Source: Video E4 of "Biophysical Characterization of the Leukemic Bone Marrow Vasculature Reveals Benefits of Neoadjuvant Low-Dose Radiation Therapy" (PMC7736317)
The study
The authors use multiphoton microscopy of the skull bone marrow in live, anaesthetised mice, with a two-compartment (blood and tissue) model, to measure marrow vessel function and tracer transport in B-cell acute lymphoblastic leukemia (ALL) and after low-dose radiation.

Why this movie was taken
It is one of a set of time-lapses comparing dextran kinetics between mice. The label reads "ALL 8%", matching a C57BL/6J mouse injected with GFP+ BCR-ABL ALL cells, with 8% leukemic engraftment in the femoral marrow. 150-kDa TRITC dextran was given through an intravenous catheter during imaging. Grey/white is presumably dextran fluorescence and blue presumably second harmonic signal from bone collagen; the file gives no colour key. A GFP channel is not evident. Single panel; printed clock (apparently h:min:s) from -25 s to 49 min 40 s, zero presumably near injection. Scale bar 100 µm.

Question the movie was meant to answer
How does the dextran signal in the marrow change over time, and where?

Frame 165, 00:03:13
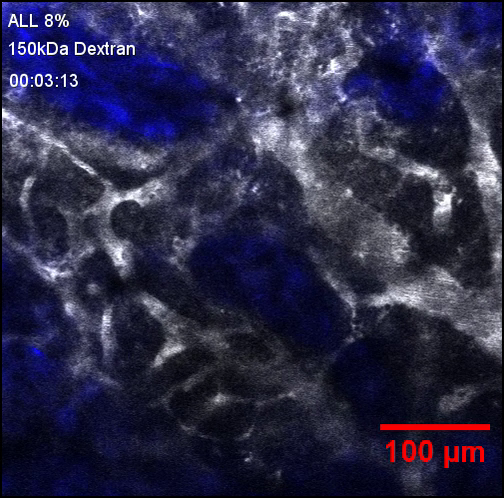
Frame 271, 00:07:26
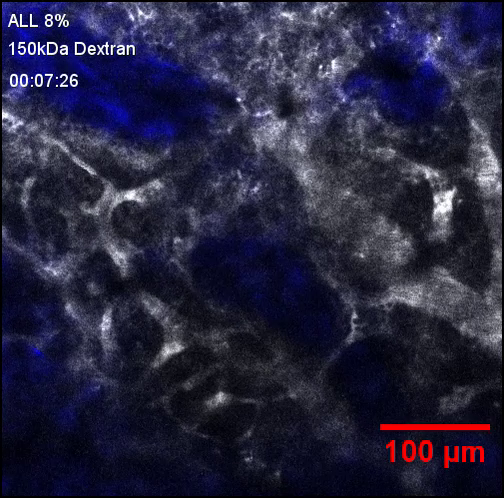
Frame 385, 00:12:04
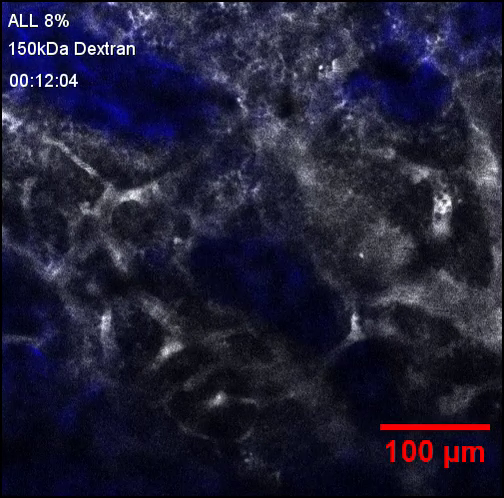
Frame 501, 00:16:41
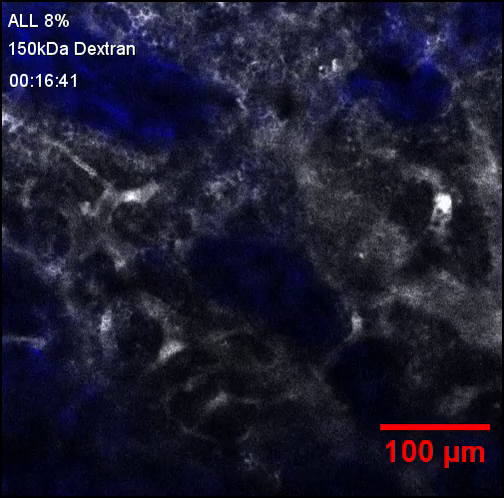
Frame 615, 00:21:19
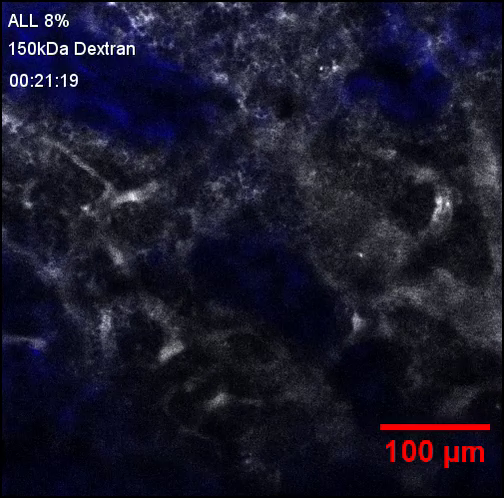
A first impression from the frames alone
Tracer haze stops at a nearly fixed border inside the marrow instead of spreading into the adjacent dark cord. Seen: one cord hazes strongly within about 3 min, while its neighbour, touching a bright vessel, stays much darker. The border remains in roughly the same place for many minutes, and the dark area becomes a rounded island some tens of micrometres across. Known: a freely diffusing macromolecule in open interstitium should smear such a border over this time. Inference: there may be a local transport barrier, dense cell packing, a large tracer-excluding cell or cell nest, or a poorly permeable vessel wall. Out-of-focus lumen under the hazed cord could also create the pattern.

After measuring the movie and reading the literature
Blood tracer stops at one sharp marrow border
In one strip of skull marrow in one leukemic mouse, a large tracer leaking from blood filled one half and left the other nearly empty, with a border a few micrometres wide that stayed in place for 10 to 20 minutes; the cause is untested.

What cannot be settled comes first: the cause. No z-stack or cell label is in the file, and what follows is one border, in one cord, in one of three dextran movies. My search for a second in the other two was not specific.

What is seen is firm. After injection, 150-kDa dextran fills most marrow vessels at once and then leaks. A cord between the wide channel and a diagonal capillary looks uniformly dark at 12 s. Within three minutes its upper-left half hazes; its lower-right half, touching the brightest vessel in view, barely does. At 193 s they stand 31 and 13 counts above baseline, while bone reads 10 from glare alone. Drift is below 1 px over this period and saturation negligible.

The border's fitted centre stays within about 3 µm from 1 to 22 min, with a width of 4 to 5 µm until 10 min. Later it may widen to about 10 µm, within error. Free spreading from a step in one open interstitium would need a diffusion coefficient below about 0.01 µm²/s, a rough bound that ignores supply and washout, and thousands of times below free dextran (general knowledge). So if the haze is interstitial, the halves are not openly connected.

Is it interstitial? A lumen already filled underneath would be bright at 12 s and decay with the blood. The haze instead rises while lumen falls, then holds at 0.35 to 0.43 of lumen. That rejects the first reader's filled-sinusoid worry, but not a slowly filling, cell-packed vessel. The vertical vessel nearby takes three minutes to fill, and the channel end of the strip is brighter early. A rim on the border, empty at first, brightens with the haze but drops below it by 5 min, so it does not prove a lining. A single megakaryocyte is less likely: the late patch is about 38 µm across, against published means of 20 to 22 µm, and is the remnant of a larger dark cord.

Cord-to-cord patchiness is also visible in the healthy control, while after 4 Gy most cords fill. Nothing here ties the border to leukemia.

The paper's video shows the border, but Fig. 2H plots only an averaged curve from regions thresholded for uptake. Patchy leak in leukemic marrow is known (PMC5598545). What remains is one sharp, stationary example. Endothelial and GFP channels with a z-stack would decide most rivals.

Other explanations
1. Large tracer-excluding cell (megakaryocyte) or compact nest, about 20%. For: rounded late, beside a vessel, signal falls to bone level. Against: about 38 µm exceeds the mean megakaryocyte diameters of 20 to 22 µm in PMC5527048, and until 700 s the dark area is a much larger cord. No marker.
2. Hazed half is a slowly filling, cell-packed sinusoid, border = vessel wall, about 20%. For: the neighbouring vertical vessel itself fills slowly (23 at 12 s to 176 at 193 s); mmc6 is labelled intravascular cell clumping; along the strip the channel end is brighter at 12 to 48 s, which a front would also give. Against: haze stays at about a third of lumen and then tracks it; between channel and capillary the strip rises nearly uniformly. Not excluded.
3. Geometry (haze or island at another depth, slanting cord boundary), about 10%. A lumen already filled below the cord is rejected: it would have been bright at 12 s and decayed with the lumen. Other depth effects are not.
4. Artefact (drift, saturation, repeated frames, display), under 5%: checked; both sides are in the same frames.
5. Bone under the island, unlikely: blue minus green 12.9 in the island and 13.3 in the haze, against 23 to 74 in bone.

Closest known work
Nearest, opened by keyword: PMC5598545. TRITC-dextran leakage in AML calvarium; AML-engrafted areas leakier than non-engrafted, Nestin+ vessels less leaky than Nestin- in normal marrow. Same: patchy leak. Differs: AML, 65-85 kDa, no stationary border in the passages read. Left as new: only that one border inside one cord stayed sharp and fixed.
PMC7736317 (source, opened): same movie, averaged uptake only.
PMC8770570 (opened by keyword): 70-kDa dextran leaks within minutes and outlines marrow cells as dark objects in bright interstitium; single cells, no excluded territory in the passages read.
PMC5527048 (opened by keyword): megakaryocyte size and vessel contact, for rival 1.
PMC7156750 (opened by keyword): 70- and 150-kDa dextran applied through the skull; signal at 60 min lower for 150 kDa.
PMC3615073, PMC2746604, PMC3498626 (titles and openings only): uneven macromolecule transport in solid tumours.

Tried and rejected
Split-half texture test for a cell network inside the island: 0.98 to 1.00 everywhere, bone included, so uninformative. Automatic search for new interior borders in three movies: flags 18 to 27% of eligible pixels, not specific; it finds the known border region but cannot count others. Lines L3 and L4 dominated by lumen, not used except L4 at 160 to 250 s. Dark-area fractions (47% main, 69% control, 58% 4 Gy below 0.15 of lumen at about 5.5 min) rest on an imperfect bone mask and are not used to compare mice; taken at face value, the control has more dark tissue than the leukemic mouse, against a leukemia-specific exclusion. Lumen already filled under the haze: rejected by kinetics. Literature search for fixed marrow borders: none, titles and abstracts only.

